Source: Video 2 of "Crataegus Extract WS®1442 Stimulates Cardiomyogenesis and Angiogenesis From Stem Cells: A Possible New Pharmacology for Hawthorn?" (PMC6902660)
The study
The authors treat differentiating mouse and human embryonic stem cells with the hawthorn leaf-and-flower extract WS 1442, or with fractions of it, and test whether this affects the formation of heart muscle cells.

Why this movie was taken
It belongs to the tests of separate fractions of the extract. Mouse embryonic stem cells (CGR8 line; whether wild type or the Myh6-GFP reporter version is not stated for this movie) differentiate spontaneously on gelatin-coated plastic. This culture received the methanol (MeOH) eluate from a Sephadex LH-20 column, 0.1 mg/ml, from day 4 to day 6, and was filmed on day 11. A companion movie shows cells treated with the whole extract; no untreated control movie is listed. Single greyscale panel, apparently transmitted light, with no fluorescent marker visible. 241 frames; frame interval, playback speed and scale are not given, and no clock or scale bar is visible in the frames shown.

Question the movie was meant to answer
What, if anything, do the cells in the treated culture do over time on day 11, and where in the field?

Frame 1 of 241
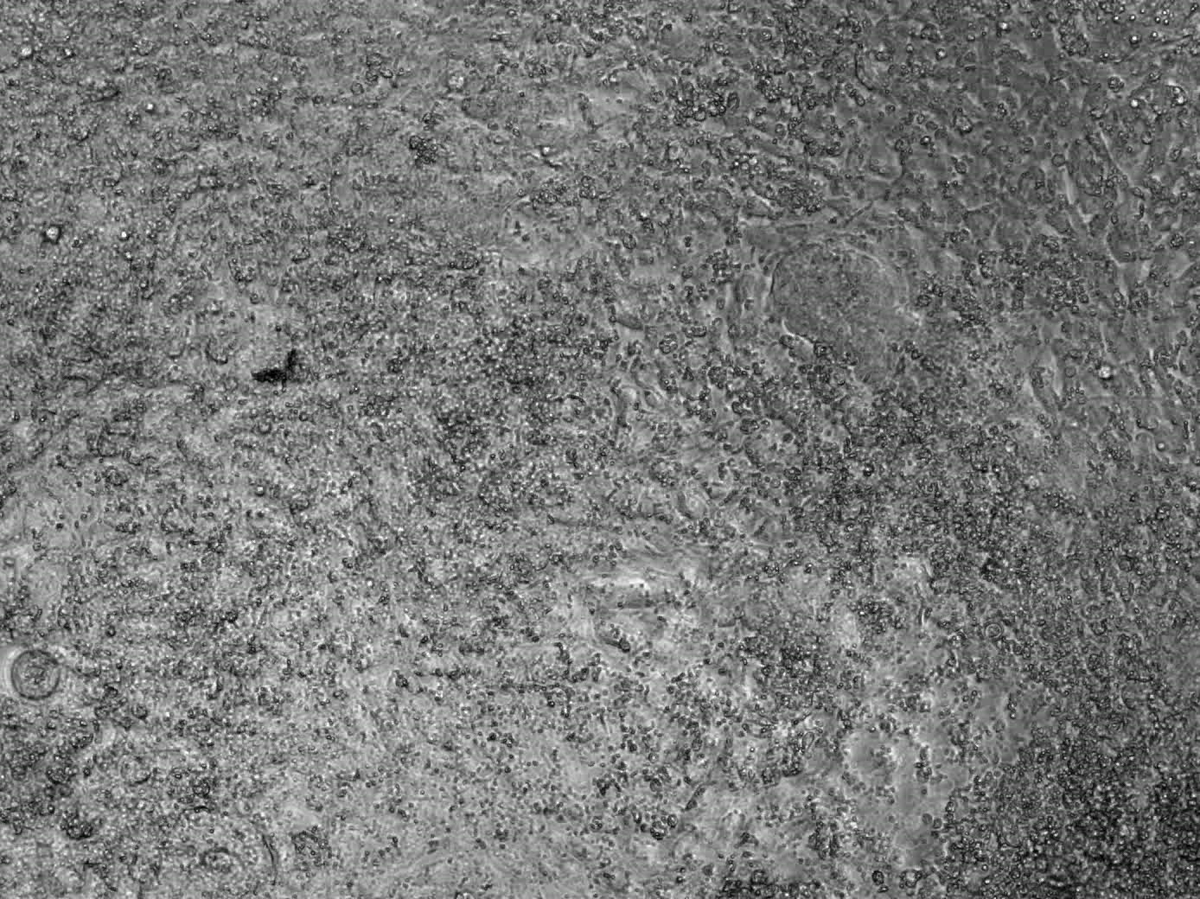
The mouse embryonic stem cells have, by day 11, grown into a crowded, uneven layer on the gelatin. Spread, elongated cells lie beneath and between dense patches of small, rounded, refractile bodies, which are probably loosely attached or dying cells and debris. A few smoother, rounded areas, one with a curved boundary just outside the close-up, may be thicker mounds or cyst-like structures. Contrast comes only from how cells bend light, so no cell type can be identified by shape alone.

In other spontaneously differentiating mouse cultures, some cells pass through mesoderm to cardiac progenitors at about the time this fraction was given (days 4 to 6), and contracting heart muscle cells appear several days later. Such cells fire by themselves: pacemaker currents depolarise the membrane, calcium enters and triggers more release from internal stores, and sarcomeres shorten. Gap junctions pass the excitation to neighbours, so a connected patch twitches together and tugs on passive cells around it.

The movie therefore tests for function: repeated, local, reversible displacement would point to working cardiomyocytes, whereas slow drift would suggest migration or stage movement. This single frame shows a dense, heterogeneous culture but cannot show contraction, and without an untreated control the movie alone cannot credit the fraction.

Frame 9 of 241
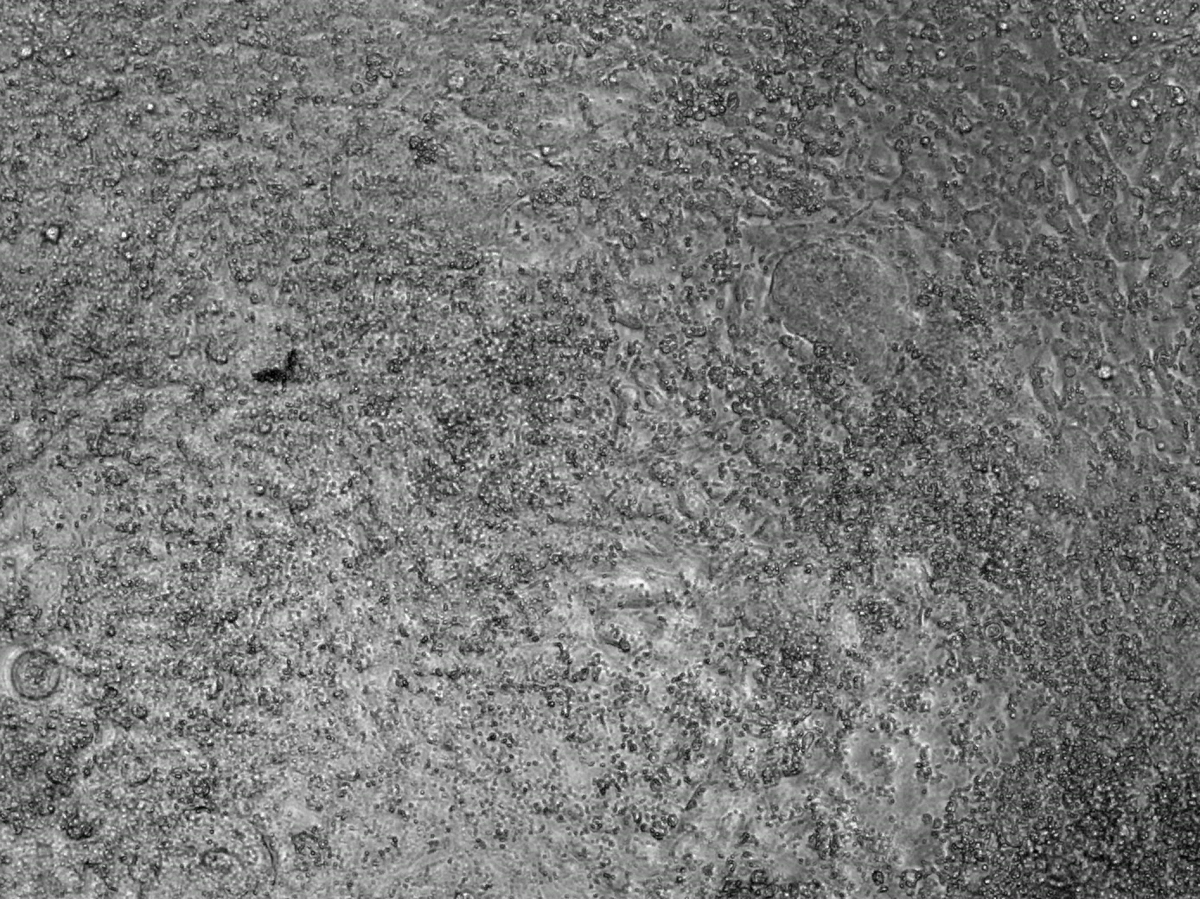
The culture contracts in several places within these eight frame steps, one patch after another. The rounded mound is drawn in first, at about frame 2, and lets go by frame 5. The central granular patch follows, its refractile bodies pulled inward from frame 4 and strongest at frame 5. A dense group of dark cells at the field margin twitches around frame 4. A granular patch beyond the compact dark clump and a corner patch near the ring-like structure shorten last, around frame 7. By frame 9 all have nearly returned to rest.

Brief, local, reversible inward pull is what small groups of working heart muscle cells would produce: calcium release shortens the sarcomeres, and calcium reuptake lets the stretched layer recoil. The ring-like structure holds still throughout, which argues against stage movement.

The staggered order means that the culture does not beat as one sheet. Excitation may pass slowly between patches, or each may have its own pacemaker; one round of beats cannot tell which.

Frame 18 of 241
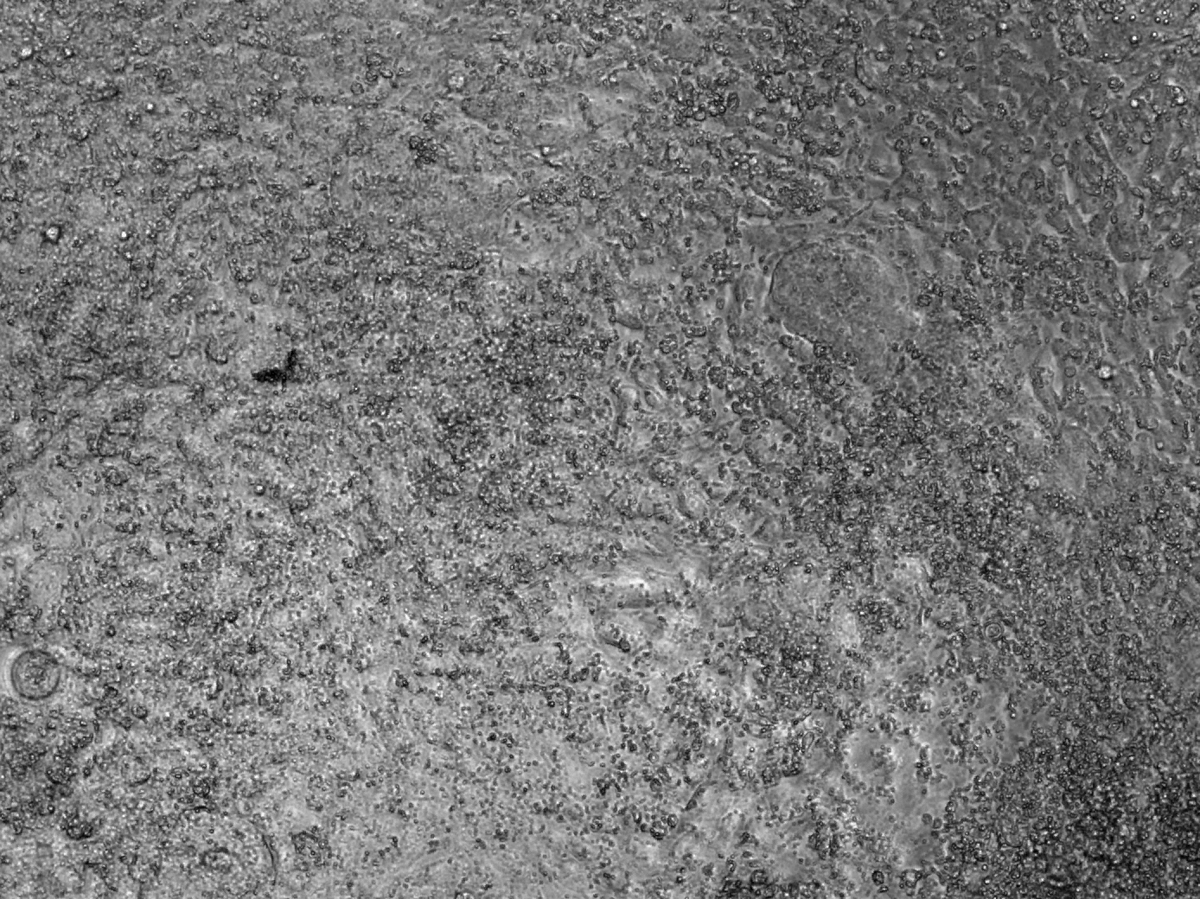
The culture rests over most of these nine frame steps. The mound, the central granular patch, the corner patch and the patch beyond the dark clump all hold their shapes and spacing, as expected for groups of cells between firings, with calcium back in the stores and pacemaker currents slowly bringing the membrane toward threshold.

One group is active. The elongated, spread cells at the field margin beyond the mound shift slightly together around frames 16 and 17 and return by frame 18, while the rest of the layer stays still. The movement is smaller than that of the mound or the central patch, which could mean few contractile cells, or a focus that lies mostly outside the field and only tugs on these cells.

The tissue returns to rest without lasting deformation, so it behaves elastically. Patches that beat at different times and then all rest fit separate contractile groups better than slow migration or drift. No marker shows which cells are cardiomyocytes.

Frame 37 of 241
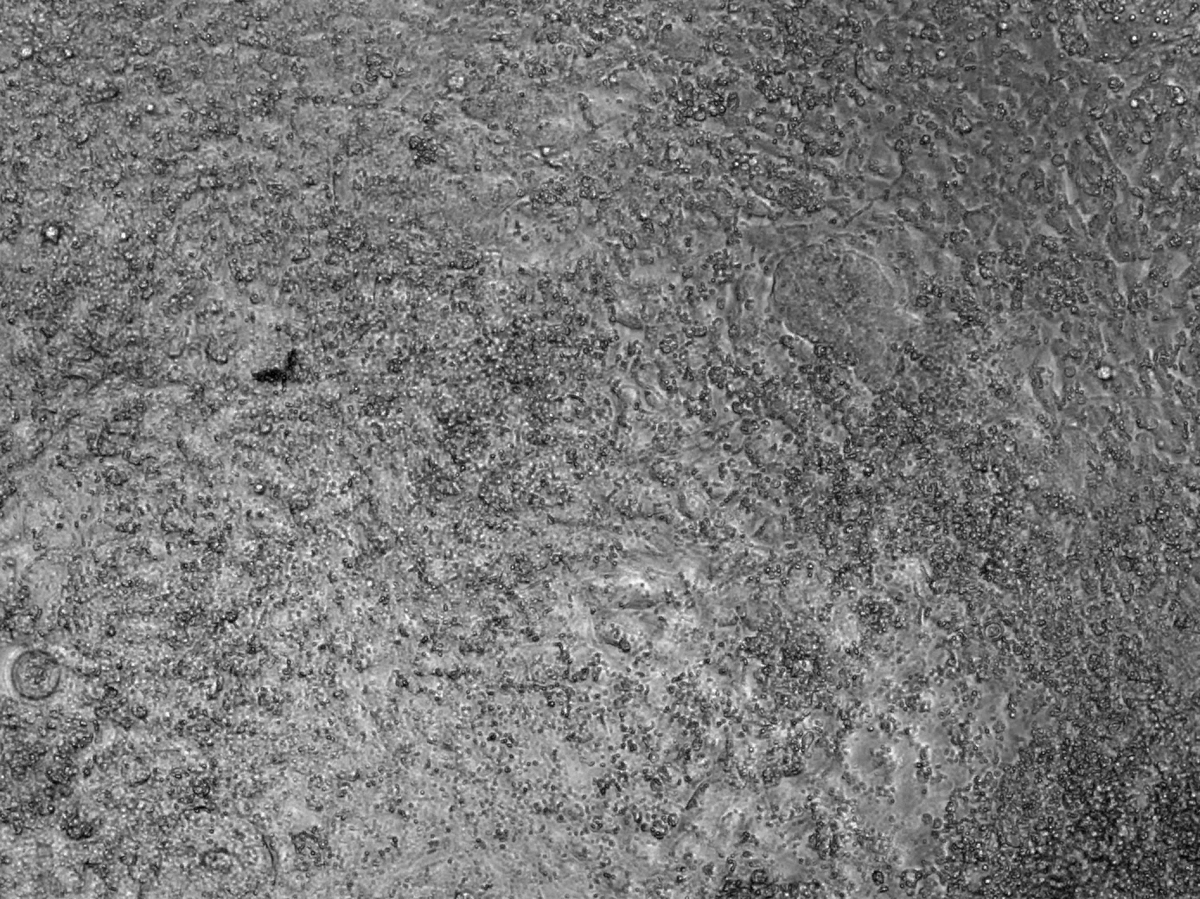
The culture goes through a full round of contractions and begins another. The rounded mound shortens at frames 19–20, its opposite rims drawn toward each other. The central granular patch contracts three frames later, at frames 22–24, when its dark clusters on opposite sides move inward. The patch beyond the dark clump shortens at about the same time and the corner patch at frames 25–27. Everything is then still for several frames.

The spread cells at the margin beyond the mound twitch near frame 31, and the mound contracts again about four frames later, strongest at frame 36. In the current frame it is already relaxing, the dense dark cells are also easing, the patch beyond the dark clump is shortening, and the central patch has not yet moved.

The same order, marginal cells, mound, then central patch, suggests that excitation passes from one group to the next through weakly coupled cells. A coupled sheet with good gap-junction contact would contract almost at once, so delays of three or four frames probably mark narrow or poorly coupled bridges.

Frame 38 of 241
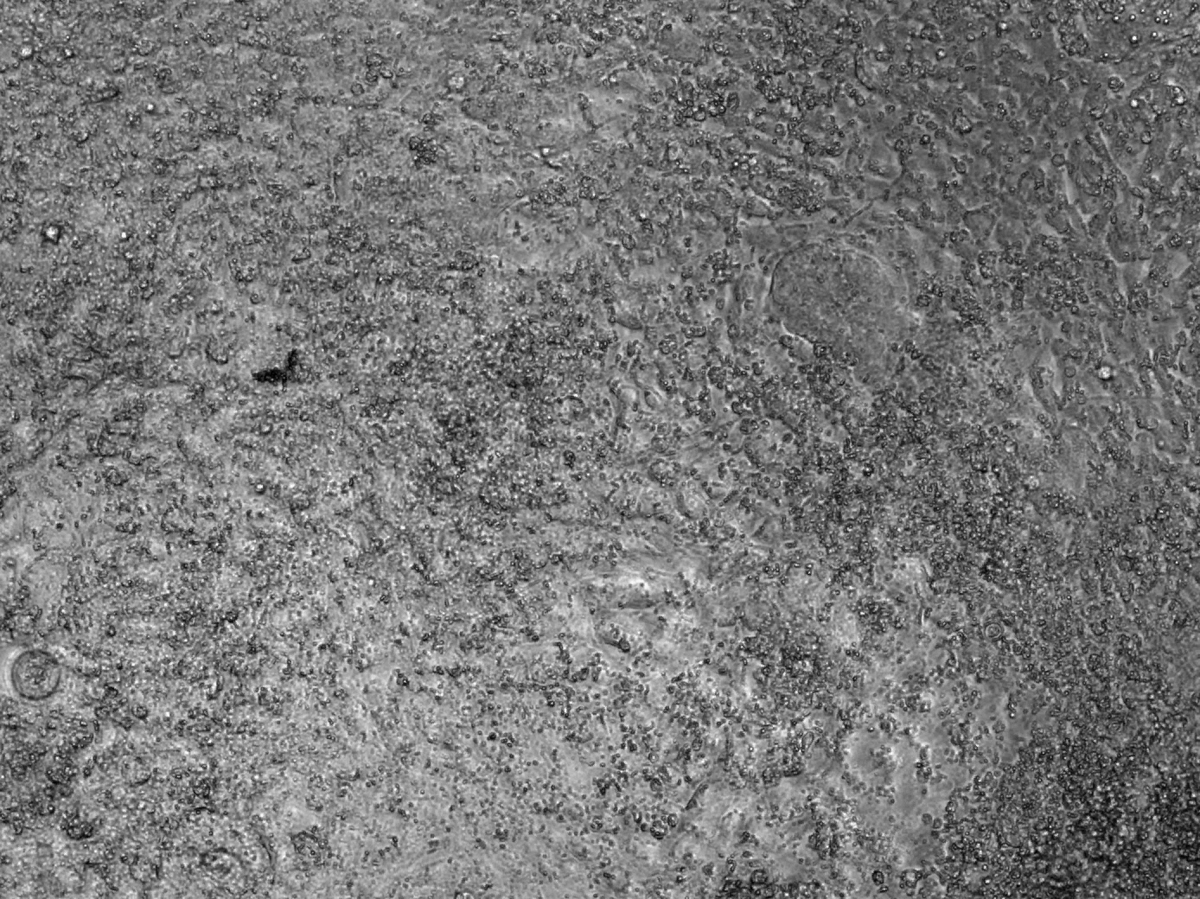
Contraction moves from the mound to the central granular patch within this single frame step. The mound relaxes: its rims move apart again and its surface regains its fine grain, as sarcomeres lengthen and the stretched layer recoils. In the same step the central patch shortens abruptly, its upper and lower dark clusters drawn toward each other. The looped cells beside it are tugged slightly toward the centre of the patch, a passive response that shows force passing into neighbouring tissue. The corner patch near the ring-like structure also contracts.

The ring-like structure does not move, so this is local shortening and not a shift of the whole field.

The central patch starts about three frames after the mound did, the same lag as in the previous round. A fixed order and similar lag support conduction from mound to patch, although the movie reports movement only and not voltage or calcium. Two independent pacemakers could also keep this order for a few beats.

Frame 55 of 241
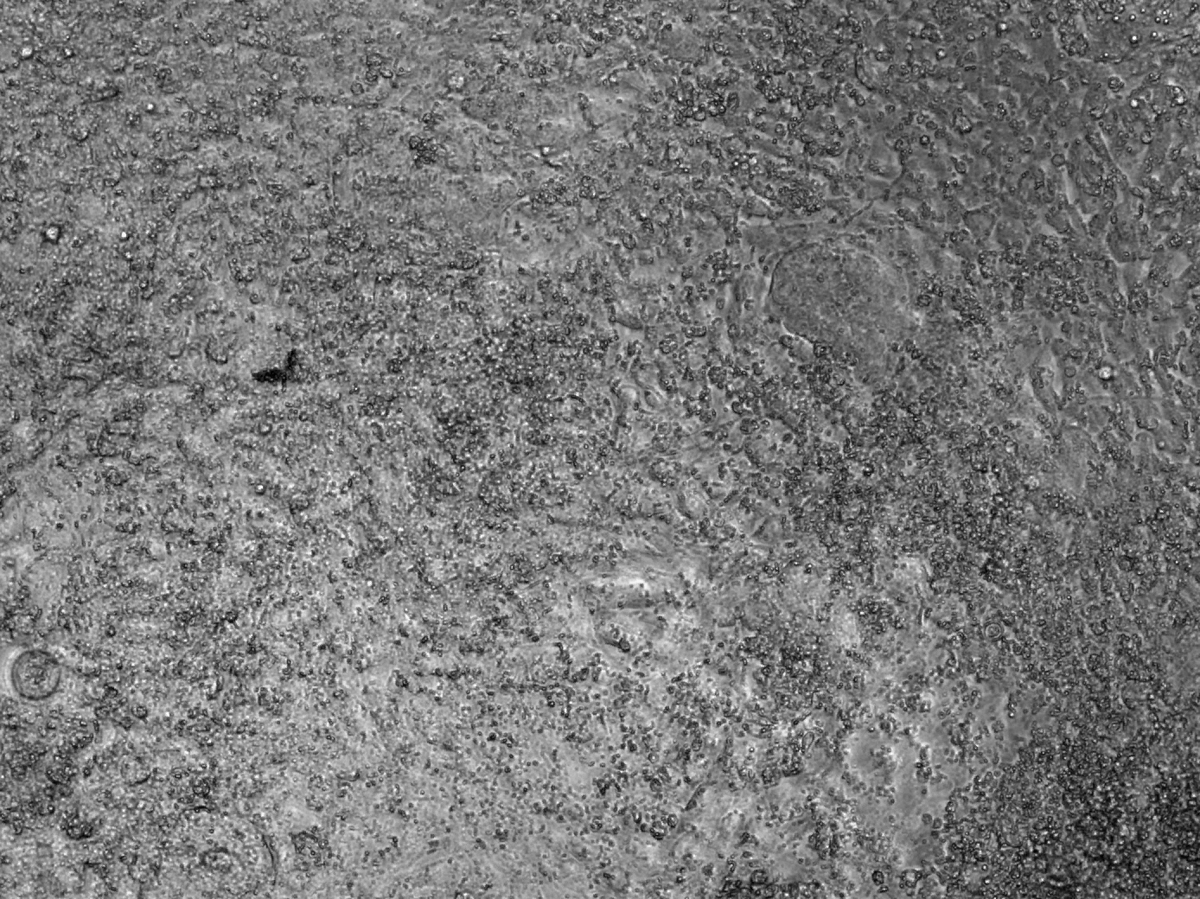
The central granular patch finishes its contraction early in this interval: it is shortest at frame 39 and back at rest by frame 42, and the corner patch follows the same course. Its inward pull is clear, with opposite dark clusters approaching by roughly 3% of the distance between them.

The spread cells at the margin beyond the mound then twitch at frames 46–47, but this time neither the mound nor the central patch follows. That skipped response is informative. This marginal beat came about eleven frames after the mound's last onset, whereas the two followed ones came about twelve and fourteen frames after. The mound, or the bridge to it, was perhaps still refractory, so the impulse died out. Alternatively, the two groups fire separately and merely coincided before.

The patch beyond the dark clump beats at frames 52–54, and granular cells next to it move a frame later, while the rest of the field is still. This group therefore can contract without the mound or central patch and probably has its own pacemaker.

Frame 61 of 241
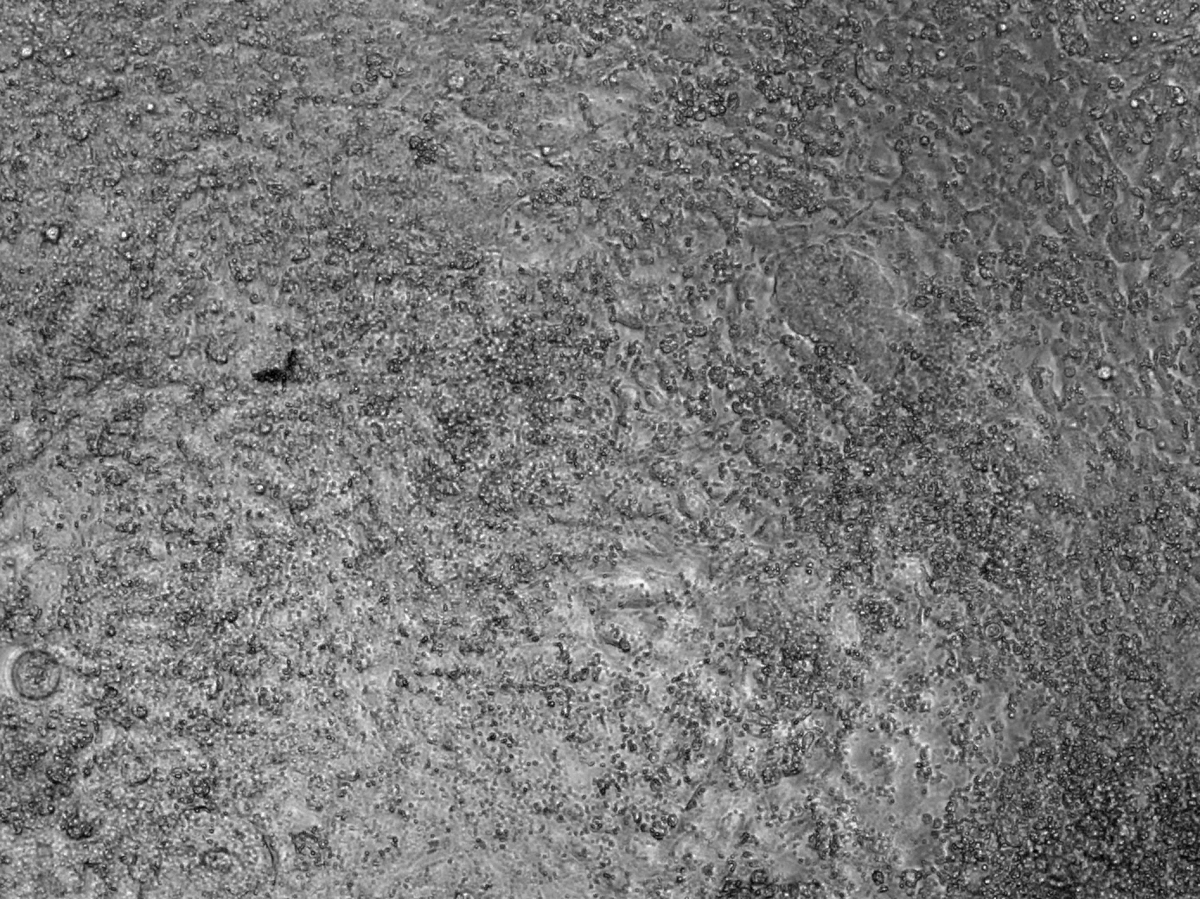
The rounded mound contracts in the last frame step, its fourth beat in the movie. It is at rest, finely grained with a dark near rim, until the frame before; then its rims are drawn toward each other, its surface turns coarse and the bodies bordering it shift. The ring-like structure holds still, so stage movement is excluded. The central granular patch has not yet moved.

This onset comes about twenty-six frames after the mound's last one, against sixteen or seventeen for the earlier gaps, because the mound skipped one beat of the marginal spread cells. Those cells move again in this same frame step. If they drive the mound, the long rest has let its sodium and calcium channels recover fully, so it can respond with almost no delay. If they do not, the mound has fired on its own after the pause, as an escape beat. One simultaneous onset cannot decide between these.

The beat is as large as the earlier ones, so the pause reflects failure to fire and not weaker shortening.

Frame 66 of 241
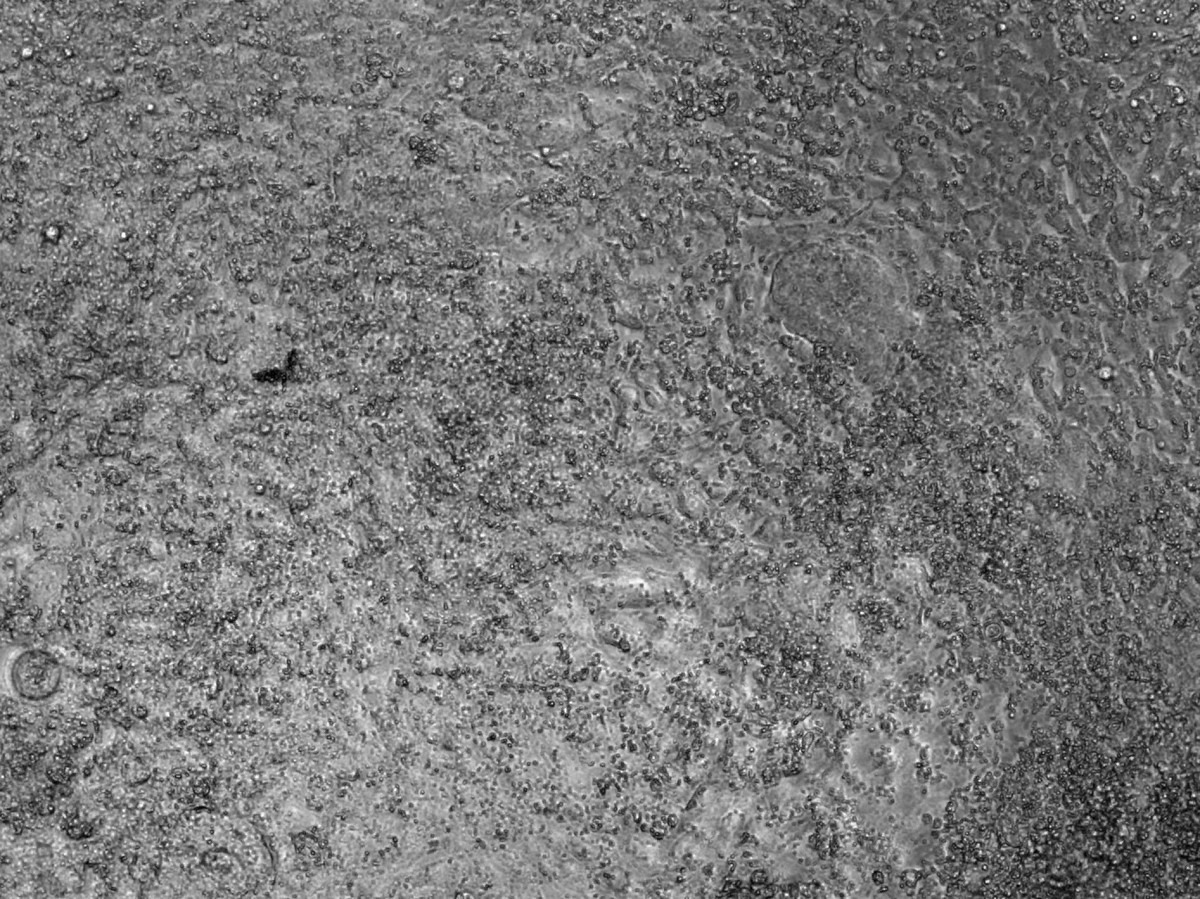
The mound relaxes and the central granular patch takes over. The mound is strongest at frame 62 and its rims have moved apart by frame 64. The central patch contracts at frames 63–65, its clusters pulled inward, and the corner patch and the dense dark cells at the margin shorten at almost the same time. By frame 66 these are letting go, while the patch beyond the dark clump is just shortening.

The central patch begins about two frames after the mound, against about three in the two previous rounds. The shorter lag follows a longer rest. This fits conduction through a bridge of cells that needs time to recover: the longer the rest, the more channels are available, and the faster the impulse crosses. It remains an inference, because displacement marks shortening and not the electrical signal.

In each patch, calcium returning to internal stores and leaving the cells would let crossbridges detach and the elastic layer recoil. Each contraction lasts only about three frames, far shorter than the rest between beats.

